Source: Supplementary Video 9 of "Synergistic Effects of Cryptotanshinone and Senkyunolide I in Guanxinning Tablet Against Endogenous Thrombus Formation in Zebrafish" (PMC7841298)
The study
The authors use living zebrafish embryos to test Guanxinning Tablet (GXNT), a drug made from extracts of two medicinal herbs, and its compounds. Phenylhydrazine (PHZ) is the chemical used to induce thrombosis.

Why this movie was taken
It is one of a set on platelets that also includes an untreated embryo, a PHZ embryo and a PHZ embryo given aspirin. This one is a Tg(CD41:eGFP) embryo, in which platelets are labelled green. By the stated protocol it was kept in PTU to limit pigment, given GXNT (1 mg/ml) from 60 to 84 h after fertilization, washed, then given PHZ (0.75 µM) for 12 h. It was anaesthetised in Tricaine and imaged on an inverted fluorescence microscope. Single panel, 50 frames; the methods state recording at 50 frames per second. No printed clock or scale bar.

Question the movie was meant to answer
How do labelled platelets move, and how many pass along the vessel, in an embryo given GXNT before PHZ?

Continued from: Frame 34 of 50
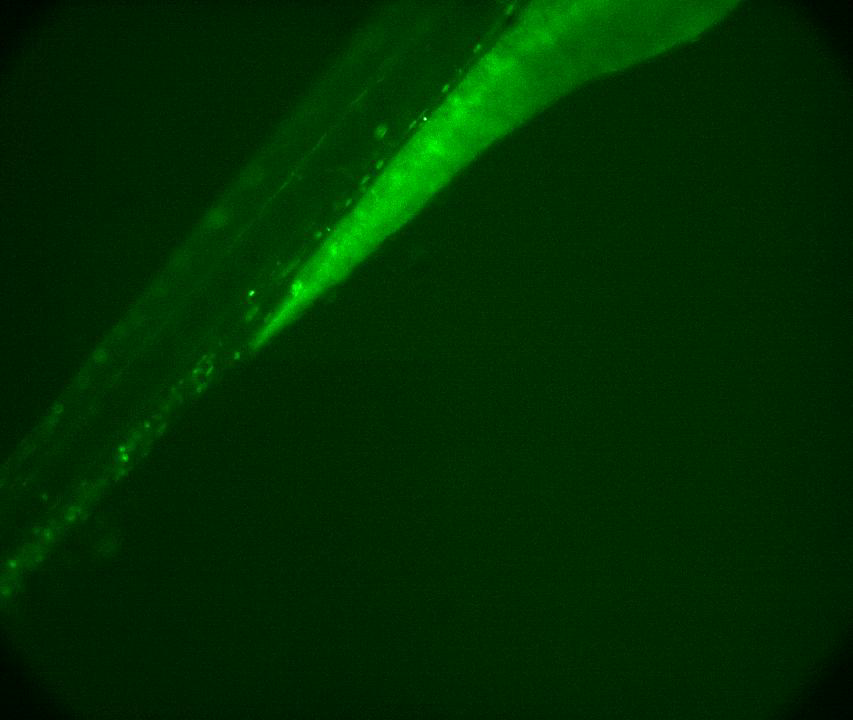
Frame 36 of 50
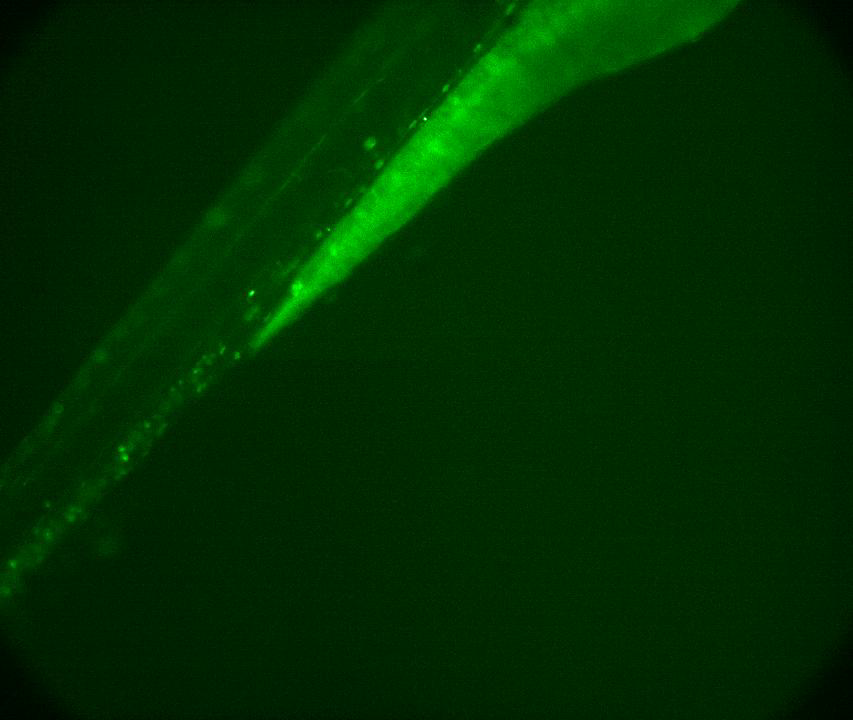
Arterial flow is easing further between beats, probably as diastole follows the stroke that launched this body. The labelled body in the dorsal aorta still moves tailward, but its second step is clearly shorter than its first, and it stays nearly round. It remains wider than the venous thrombocytes even when slow, so motion blur no longer explains its size. Defocus or a small clump could, but it is still carried by the flow rather than stuck.

The veins keep draining meanwhile. In the hematopoietic tissue, the mobile thrombocyte slips out of a cluster of residents and moves headward toward the vent, leaving the others in place. Its two long, similar steps keep the faster pace it reached on leaving the plexus, although the aortic body is at its slowest. That fits a change of channel, with the heartbeat much weaker on the venous side. Beside the yolk extension, the second venous thrombocyte moves into the next stationary cell without slowing, so contact is not holding it back. The dorsal-tail cell drifts ventrally again. No aggregate visibly builds.

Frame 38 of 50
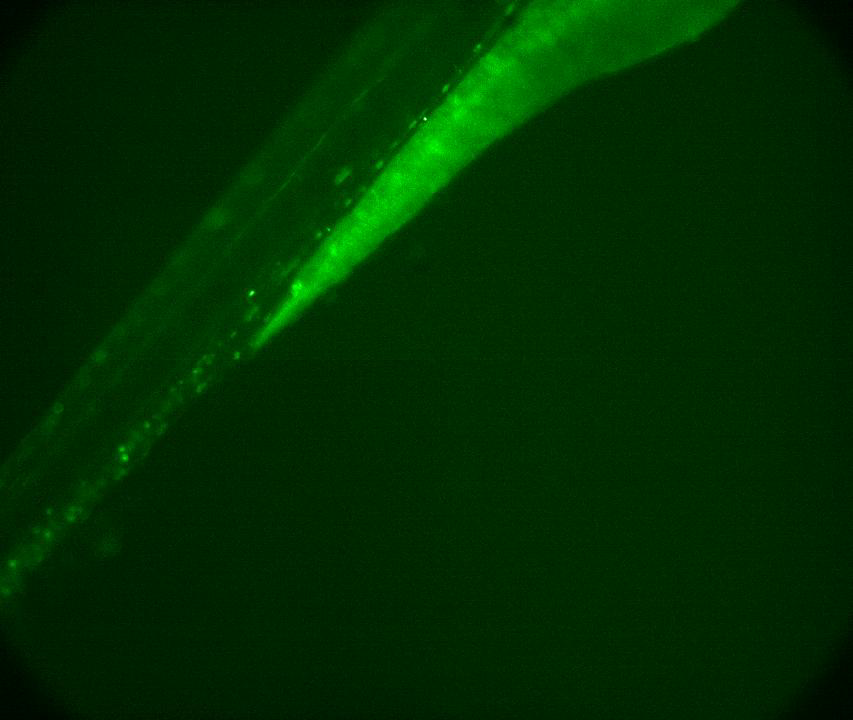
A fresh arterial push has reached the trunk. The labelled body in the dorsal aorta still heads tailward, but its second step is clearly longer than its first, and it stretches again from round to oblong along the vessel. Speed and elongation return together, so the earlier slowing was probably the trough between beats rather than drag from the wall. The two surges lie only about five or six frames apart, or 100 to 120 ms at the stated rate. Zebrafish larvae usually beat two to four times a second, so the true frame rate may be lower, which would also reduce my earlier speed estimates.

Beside the yolk extension, the second venous thrombocyte appears headward of the stationary cell it had merged with, so that overlap was probably another pass. The thrombocyte leaving the hematopoietic tissue moves past the vent in nearly equal steps, not yet showing the aortic surge. The dorsal-tail cell creeps ventrally, and no aggregate visibly forms.

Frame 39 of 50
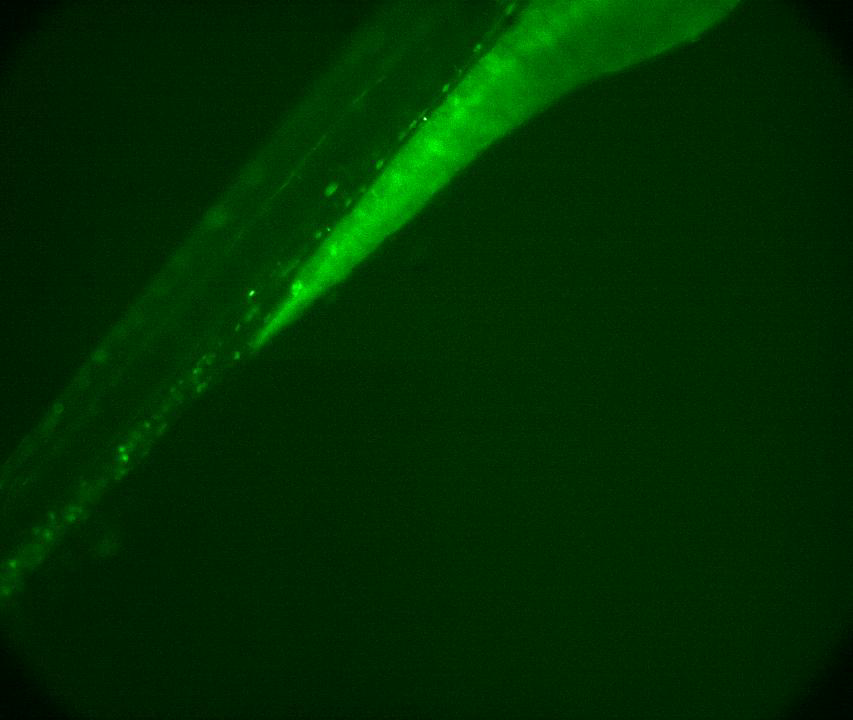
The new arterial push is already past its peak in this stretch of aorta. The labelled body still travels tailward, but its step is about a third shorter than the last one, and it shortens from an oblong to a compact, brighter oval, as expected when the same fluorescence is smeared less during exposure. It remains larger than the venous thrombocytes, leaving defocus or a small clump possible, but it is still carried freely.

The vein keeps draining. The thrombocyte from the hematopoietic tissue continues headward past the vent and nears the elongated patch below the fixed bright cell, without acceleration. Beside the yolk extension, the second venous thrombocyte takes a step similar to its last and closes on the next stationary cell. The dorsal-tail cell moves ventrally again by at least as much as in recent frames, nearing the plexus. The stationary cells hold position without visible build-up.

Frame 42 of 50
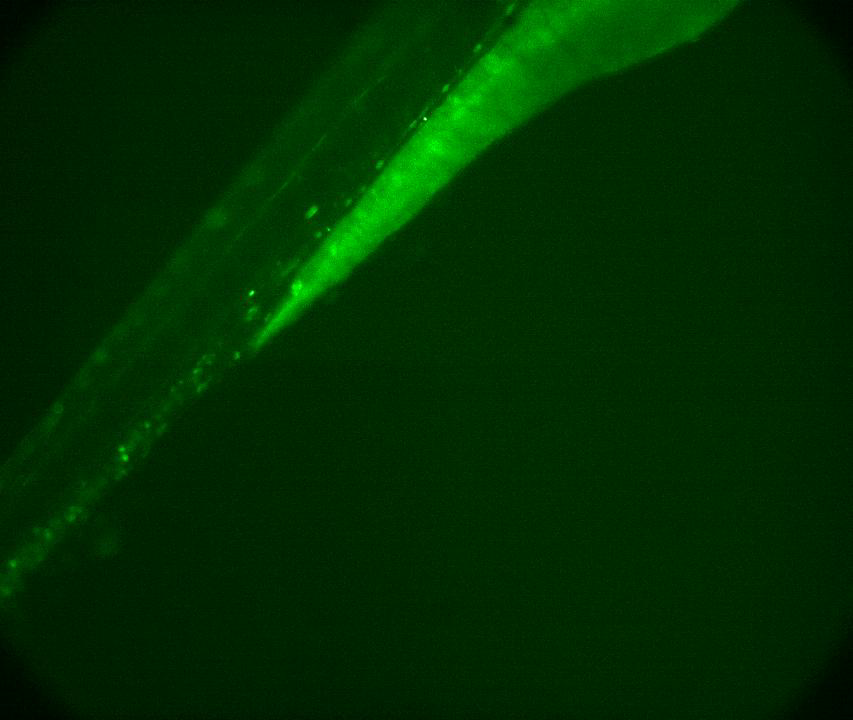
Arterial flow has passed through another trough and may be starting to rise again. The labelled body in the dorsal aorta keeps moving tailward in shortening steps. It contracts to a compact, nearly round spot, then stretches along the vessel again. That last stretch suggests a new pulse, though its final step is not yet longer. This trough comes about six frames after the previous one, which supports a heartbeat rhythm and my doubt about the stated frame rate. At its most compact, the body is bright and close to the size of a single cell, so its earlier bulk was probably mostly defocus, and a clump is now less likely.

In the vein, the thrombocyte from the hematopoietic tissue moves headward as a short streak, then merges with the patch below the fixed bright cell. The patch brightens, but overlap explains this as well as capture does. Farther headward, the second venous thrombocyte runs past stationary cells and catches up with the slower faint cell that drained in near the vent, so cells in this vein travel at different speeds, probably nearer to or farther from the wall. The dorsal-tail cell slows as it reaches the ventral plexus.

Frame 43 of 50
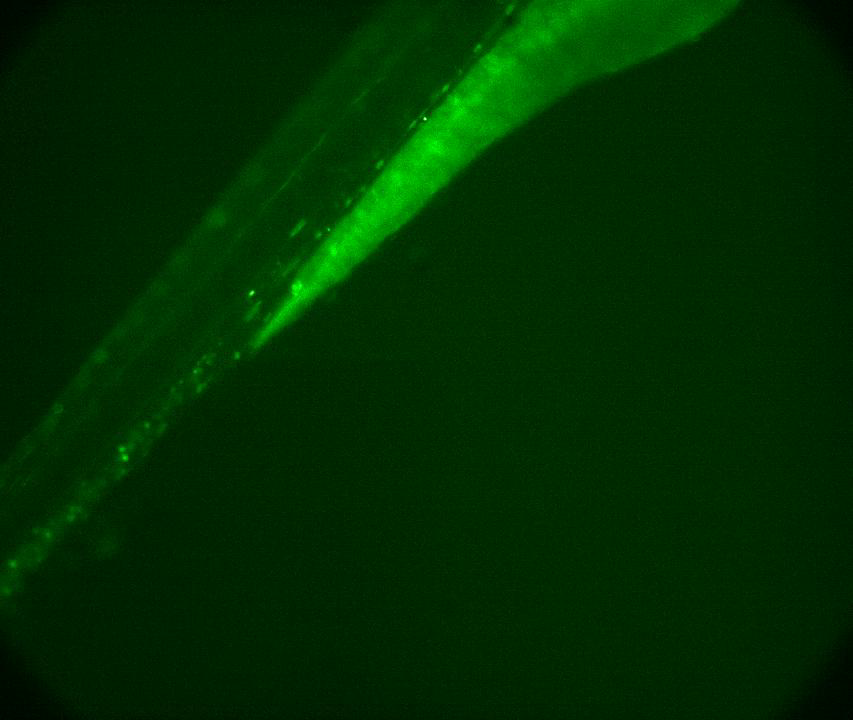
A new arterial pulse is now driving blood down the dorsal aorta, as the stretch in the last frame suggested. The labelled body advances tailward by more than its former length and becomes a longer, dimmer, slender streak, as expected when one cell's fluorescence is spread over a greater distance during exposure. Its narrow width makes a single thrombocyte likelier than a clump. This third surge again follows the previous one by about five frames, consistent with a regular heartbeat and a true frame rate below the stated one.

In the vein, the patch below the fixed bright cell draws out headward into a streak. The thrombocyte that merged with it is probably sliding past rather than being captured, although it has not yet separated. Farther headward, a faint streak now trails a stationary cell and may be the second venous thrombocyte. The fixed bright cell stays put, and no aggregate visibly grows.

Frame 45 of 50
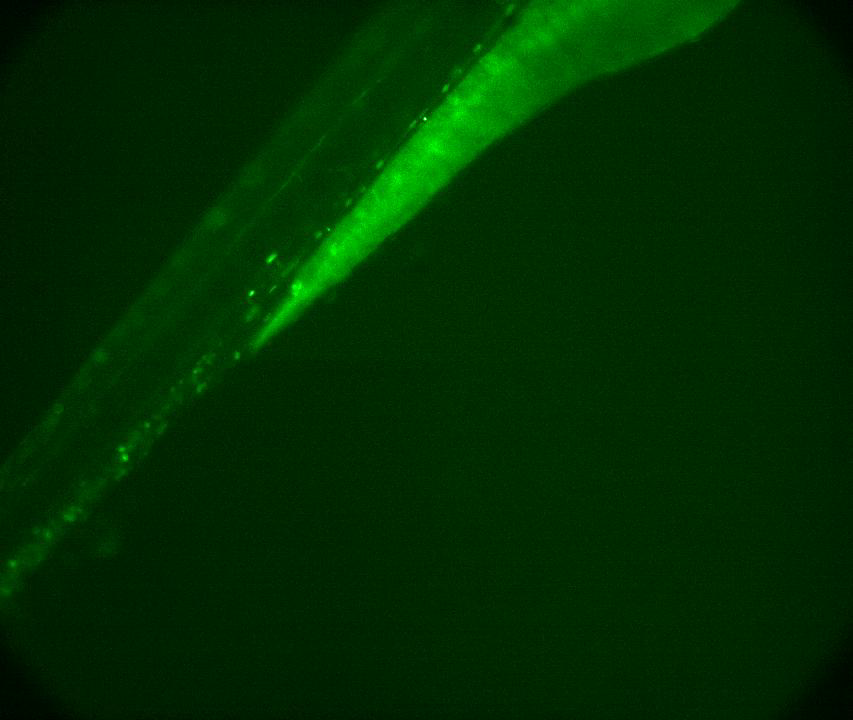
The latest arterial pulse is easing, and the aortic thrombocyte slows with it. It still travels tailward, but its second step is about three-quarters of its first, and its slender streak contracts into a compact, brighter spot. This third fall in speed and blur within the same vessel strengthens the case for one free cell carried by each heartbeat. It is nearing the level of the fixed bright cell near the vent, where a meeting would test for contact, although the two may lie in different vessels.

In the vein, the patch below that fixed cell shrinks back, and a small, faint streak separates headward and moves on. This is probably the thrombocyte that had merged with it, so the earlier brightening reflected overlap or a brief delay rather than capture. Its dimness leaves its identity uncertain. Farther headward, faint signal now lies ahead of the stationary cell it had trailed, suggesting that the second venous thrombocyte also passed. No aggregate visibly builds.

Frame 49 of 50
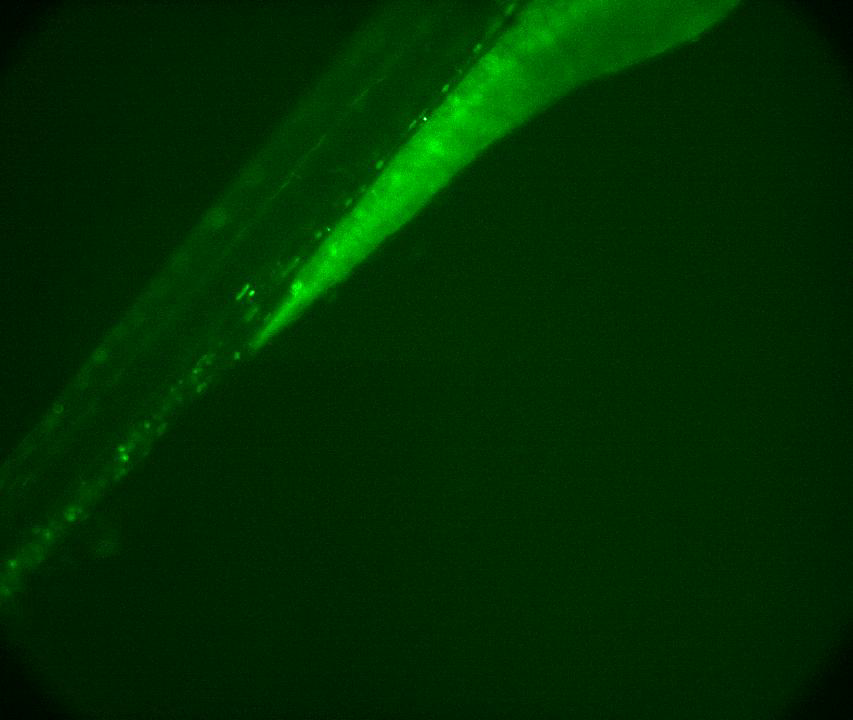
A fourth arterial pulse now carries the aortic thrombocyte past the fixed bright cell near the vent without any sign of capture. The travelling cell first slows and rounds up as flow falls between beats. It then takes a longer step and finally one about twice as long again, stretching into a slender streak on the dorsal side of the fixed cell. Adhesion would slow it on approach, but it is speeding up when they draw level. The fixed cell does not shift, so it may sit on the ventral wall of the aorta or in tissue just outside it. Behind it, toward the head, another faint, soft-edged body is appearing along the line of the aorta.

This surge comes about six frames after the last. At 50 frames per second that would mean eight to nine beats a second, so a true rate of roughly 11 to 23 is likelier.

In the vein, the small faint cell moves headward into a dim elongated patch, whose headward end then lengthens; it is probably passing through. The dorsal-tail cell, now in the ventral plexus, creeps headward very slowly, and no aggregate grows.

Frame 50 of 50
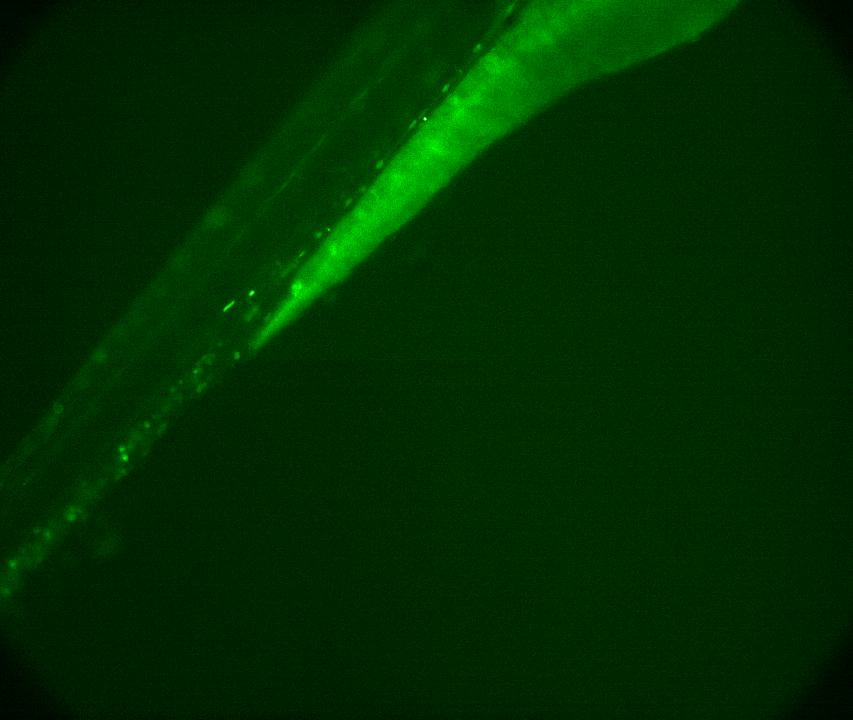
The aortic thrombocyte is now clear of the fixed cell near the vent, so this meeting was also a pass. It moves tailward by more than its own length, opening a gap behind it while the fixed cell stays where it was. Its step is as long as the last one, so the pulse is still driving it, although a shorter, brighter streak may mean that easing is near. Farther toward the head, the faint, soft-edged body also moves tailward in the aorta.

In the vein, a small streak separates from the headward end of the dim elongated patch, which remains behind. This is probably the faint cell that had entered it, overlapped rather than trapped.

By the end, aorta, vein and plexus all carry free thrombocytes, and no stationary cluster has visibly grown. The whole movie spans only about nine heartbeats, so slow thrombus growth would be missed. The flow is compatible with protection by GXNT, but attributing it to the drug needs counts from many untreated and PHZ-only embryos.

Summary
The larva's heart drives thrombocytes tailward through the dorsal aorta in pulses, and the veins bring them back more evenly. The fifty frames last 1 s at the stated rate, but they hold about nine pulses, which at two to four beats a second means roughly 2 to 4.5 s. From frame 1 to about frame 29, a bright thrombocyte travels headward beside the yolk extension, passing four stationary cells. A second leaves the tail plexus around frames 10 to 12, passes the vent around frame 17 and reaches the headward end of the field by frame 50. A third creeps through the plexus, quickens around frames 32 to 35, and crosses a fixed patch near the vent around frames 40 to 43 without being held. A small cell climbs an intersegmental vessel, runs along the dorsal edge, descends from about frame 22 and joins the ventral plexus around frame 42. A faint aortic cell surges tailward from about frame 5 to 31, a brighter one from frame 27 to 50, and another enters at the end. Most labelled cells, probably residents with some possibly adherent, never move, and no aggregate visibly grows.

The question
Labelled cells move singly: headward in the vein and tailward, in pulses, in the aorta. About ten moving cells can be followed: six in the vein, including dim ones, three in the aorta (the last only in frames 49 and 50), and one through the dorsal vessels. Frames 14, 20, 27 and 50 best show passage without capture. This is a minimum, because dim cells overlap residents. A rate per second is unsafe while the frame rate is in doubt. In the companion movies, examined the same way, the untreated embryo shows more moving cells than this one, the aspirin embryo roughly as many, and the PHZ-only embryo a single one. That order fits GXNT protection, but each is one short movie of one embryo, framing and brightness differ, and the treatment cannot be verified from the image.

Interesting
First, aortic cells surge about every 5.7 frames, while the main venous cells show almost no such rhythm. A flow model of the zebrafish trunk likewise gives a less pulsatile vein than artery (PMC10721208). Cells leaving the tail plexus speed up at the same place, from about 5 or 6 to about 9.5 pixels per frame, so channel geometry probably sets their pace more than a delayed pulse. I am confident of the rhythm, less so of the cause. Timestamped recording with a vessel reporter would test it.

Second, a row of stationary labelled cells lines the dorsal edge of the yolk extension. They could be progenitors, adherent thrombocytes or labelled pronephric cells. Their immobility is clear; their identity is not. Crossing with vessel and kidney reporters, plus hours-long confocal imaging, would separate these.

Third, one dorsal-tail cell can be followed without a break up one segment, along the dorsal edge and down another, as expected for an artery-to-vein circuit through the dorsal longitudinal vessel. Flow need not have reversed. The route is clear, but the vessels are inferred from position, so an endothelial reporter should confirm them.

